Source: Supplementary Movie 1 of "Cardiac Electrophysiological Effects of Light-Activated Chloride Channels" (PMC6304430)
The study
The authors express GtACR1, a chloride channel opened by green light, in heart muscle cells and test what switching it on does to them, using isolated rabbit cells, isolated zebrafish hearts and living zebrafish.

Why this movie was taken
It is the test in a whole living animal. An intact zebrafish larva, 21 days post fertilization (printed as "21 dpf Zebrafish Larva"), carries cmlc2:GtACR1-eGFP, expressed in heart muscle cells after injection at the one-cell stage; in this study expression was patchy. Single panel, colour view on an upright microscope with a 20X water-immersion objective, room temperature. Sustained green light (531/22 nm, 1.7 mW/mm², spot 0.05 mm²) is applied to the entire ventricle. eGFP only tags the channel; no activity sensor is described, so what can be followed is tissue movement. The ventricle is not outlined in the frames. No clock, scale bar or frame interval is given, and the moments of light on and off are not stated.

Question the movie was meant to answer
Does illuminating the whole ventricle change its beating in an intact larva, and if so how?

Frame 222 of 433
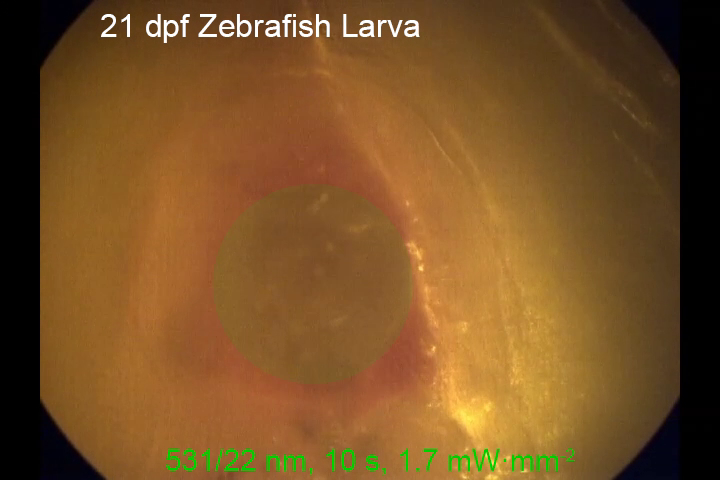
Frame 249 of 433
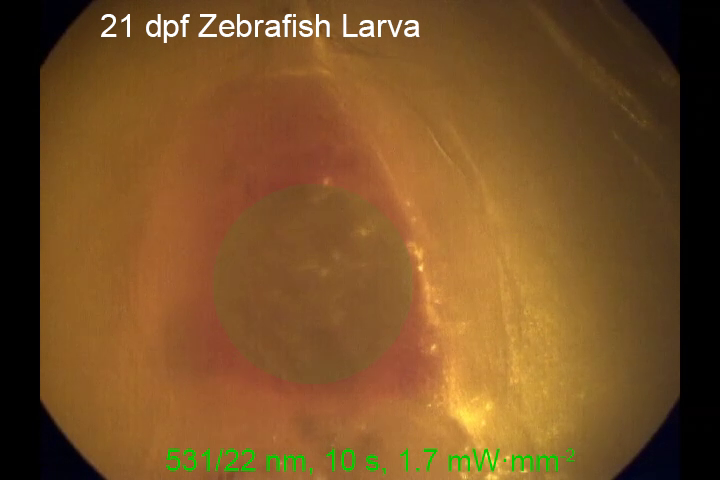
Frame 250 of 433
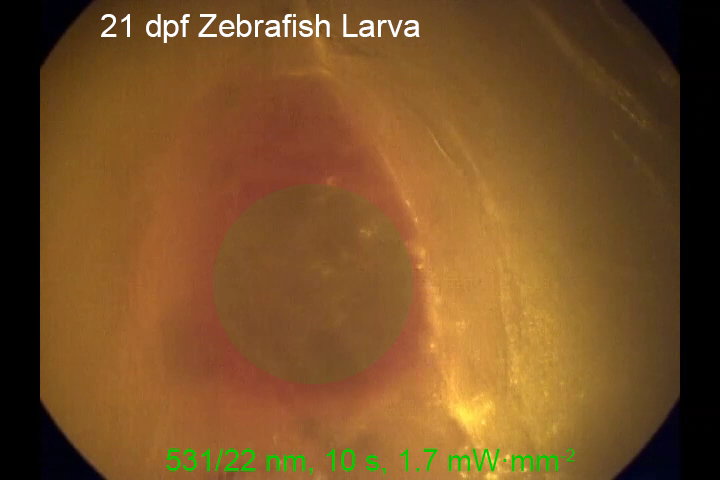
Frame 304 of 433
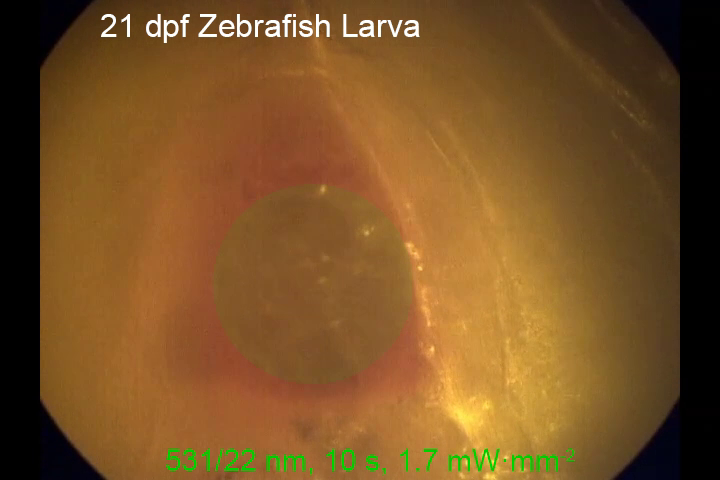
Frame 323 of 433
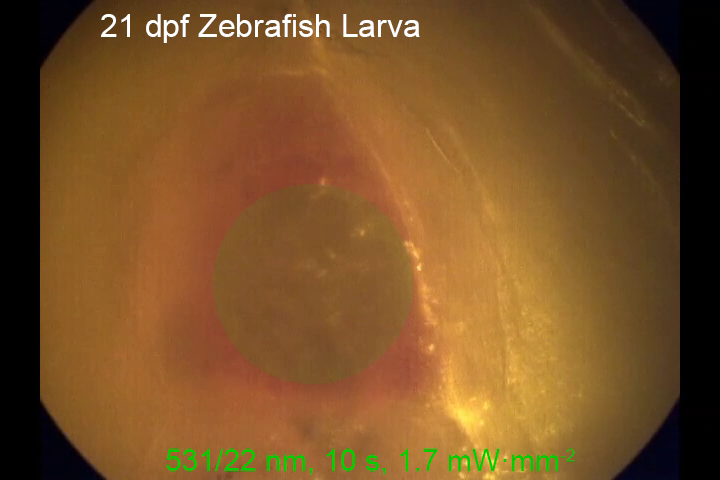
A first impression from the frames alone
Possible hidden atrial beats: faint clearings follow each full emptying at about the baseline interval, giving paired (short-long) beating. Seen: faint partial clearings near 228, 265, 302 and 340, each 15 to 16 frames after a full emptying; only the one at 340 is clear. The next full emptying comes about 22 frames later, giving a repeated short-long pattern of about 15 then 22. Passive suction by the relaxing ventricle could explain 228 and 302, which follow ejections, but not 265 and 340, when the ventricle had not contracted. The first atrial emptying after the annotation (390) falls 28 frames after 362, about twice the 14-frame baseline interval. Inference: the pacemaker may keep firing faster than the full contractions suggest, with some impulses exciting only part of the atrium, as in exit block or grouped beating. None were noted after 137 or 174, so they may appear only with partial recovery.

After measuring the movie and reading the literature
Atrium skips beats while a hidden rhythm continues
While green light slows this one fish's atrium to about one full beat where there used to be three, faint pulses in the atrium continue at nearly the old rate and weak extra beats later appear, as if the natural pacemaker keeps firing but only some of its signals get through.

What cannot be tested comes first: the movie has no voltage, no map of channel expression in the atrium, no control and no second larva. Everything below is mechanical evidence from one fish and one exposure.

The red corner beside the broad end of the ventricle behaves as an atrium. It darkens with blood, then clears abruptly while the ventricle reddens. Before light it empties every 13.6 frames. During light it empties fully only every 37-39 frames, and the ventricle ejects near 224, 298 and 374, after every second of the later emptyings.

The faint clearings the reader suspected are real. Five of the last five full emptyings during light are followed about 14-15 frames later by a smaller one, including one at 377 that the reader missed; none follows the first two. Depths of 0.037-0.107 all exceed the largest value in 117 quiet frames, 0.025. They sit in the same corner, with still tissue beside it. Ventricular suction could help in three of five, but 265 and 340 occur when the ventricle had not ejected.

The extra beats leave the full interval unchanged, so they do not seem to reset a slow pacemaker. If a faster clock continues, the silent gaps should carry a trace of it. With emptyings excluded, the corner shows small darkening pulses every 12.5 frames that other regions lack. Predicting slot times from the full emptyings alone, 9 of 10 silent slots exceed the quiet median against 2 of 10 halfway between (p = 0.009; background, ventricle and left shadow not significant). The evidence is modest: only 5 of 10 slots are strong, single gaps fit 11.5-11.9 frames, and a background patch once reached p = 0.015 at another period.

The best explanation, an inference, is that the pacemaker keeps firing while the atrium follows one impulse in three, then two in three, the second delayed and weak. One delayed and one blocked impulse predicts roughly the measured 14.5 then 23 frames, the grouping of sinoatrial Wenckebach block. An echo beat after each full beat remains possible. The cause is untested; scattered light on atrial muscle with relatively spared pacemaker-ring cells, reported low in myl7, would fit. Whether weak beats involve only part of the atrium is not shown.

The paper reports only ventricular inhibition, and none of the figures opened shows the larval heart. The nearest opened work is a review of zebrafish heart optogenetics describing light-induced pacemaker slowing and AV block, and genetic sinoatrial conduction failure. The grouped atrial beating under GtACR1 is what remains new: a new case of a known kind.

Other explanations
1. Passive suction by the relaxing ventricle as the full cause, about 0.1. For: 228, 302 and 377 (3 of 5) coincide with apex refilling. Against: 265 and 340 (2 of 5) come when the ventricle had not ejected, and 340 is the deepest. It may enlarge the other three.

2. Atrial echo or after-contraction triggered by each full beat, about 0.2. For: tight 13.7-14.7 frame coupling. Against: it does not itself predict pulses in gaps without a second beat (before 213), nor the unchanged full interval. Only voltage could separate it from exit block.

3. Slowed pacemaker with a true 37-frame period, pulses being mechanical ringing or noise, about 0.15. For: pulses are weak and single gaps fit 11.5-11.9 frames. Against: pulses precede the first full emptying (100, 113, 124), and appear at both the first and second silent slots of a gap.

4. Drift, focus, compression or overlay artefact, below 0.05.

5. Breathing or body movement, below 0.05: background regions show no 12.5-frame signal.

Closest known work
Nearest opened: PMC8733579 (review). It describes Arrenberg 2010: NpHR light on embryonic zebrafish hearts mapped the pacemaker to the sinoatrial ring, slowed or stopped the heart, and gave AV block of graded degree; and popdc2 knockdown causing sinoatrial conduction failure (Kirchmaier 2012). Same: light-induced block and sinoatrial conduction failure in zebrafish. Left as new: grouped 3:1 then 3:2-like atrial beating with a continuing faint rhythm, under GtACR1 light aimed at the ventricle. The two originals were not opened, so they may contain more.

PMC6304430 (source, opened): same movie; ventricular inhibition only. 
PMC10435232 (opened): GtACR1 arrests 4-dpf hearts; no grouped atrial beating in passages read. 
PMC10435233 (opened): bistable rhodopsins arrest the heart; atrium-ventricle timing unchanged. 
PMC3473062 (opened): isl1 mutants show sinus block; pacemaker ring cells have low myl7. 
PMC9642998 (opened): genetic sinus arrest in adult zebrafish by ECG. 
PMC12905712 (opened): human sinoatrial Wenckebach by ECG, similar grouped beating.

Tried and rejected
Image shift as cause of the dips; codec keyframe timing; a 12.5-frame signal in background, ventricle or left shadow; dips after the first two full beats (none). The bead strip beside the corner repeats the large events but its 12.5 peak is weak (R2 0.07), so it is not independent support. Single-gap period fits gave 11.5-11.9 frames and do not confirm 12.5 alone. The 25-cycle fit from the last baseline beat to the first beat after light is dropped as evidence: the integer was chosen freely.

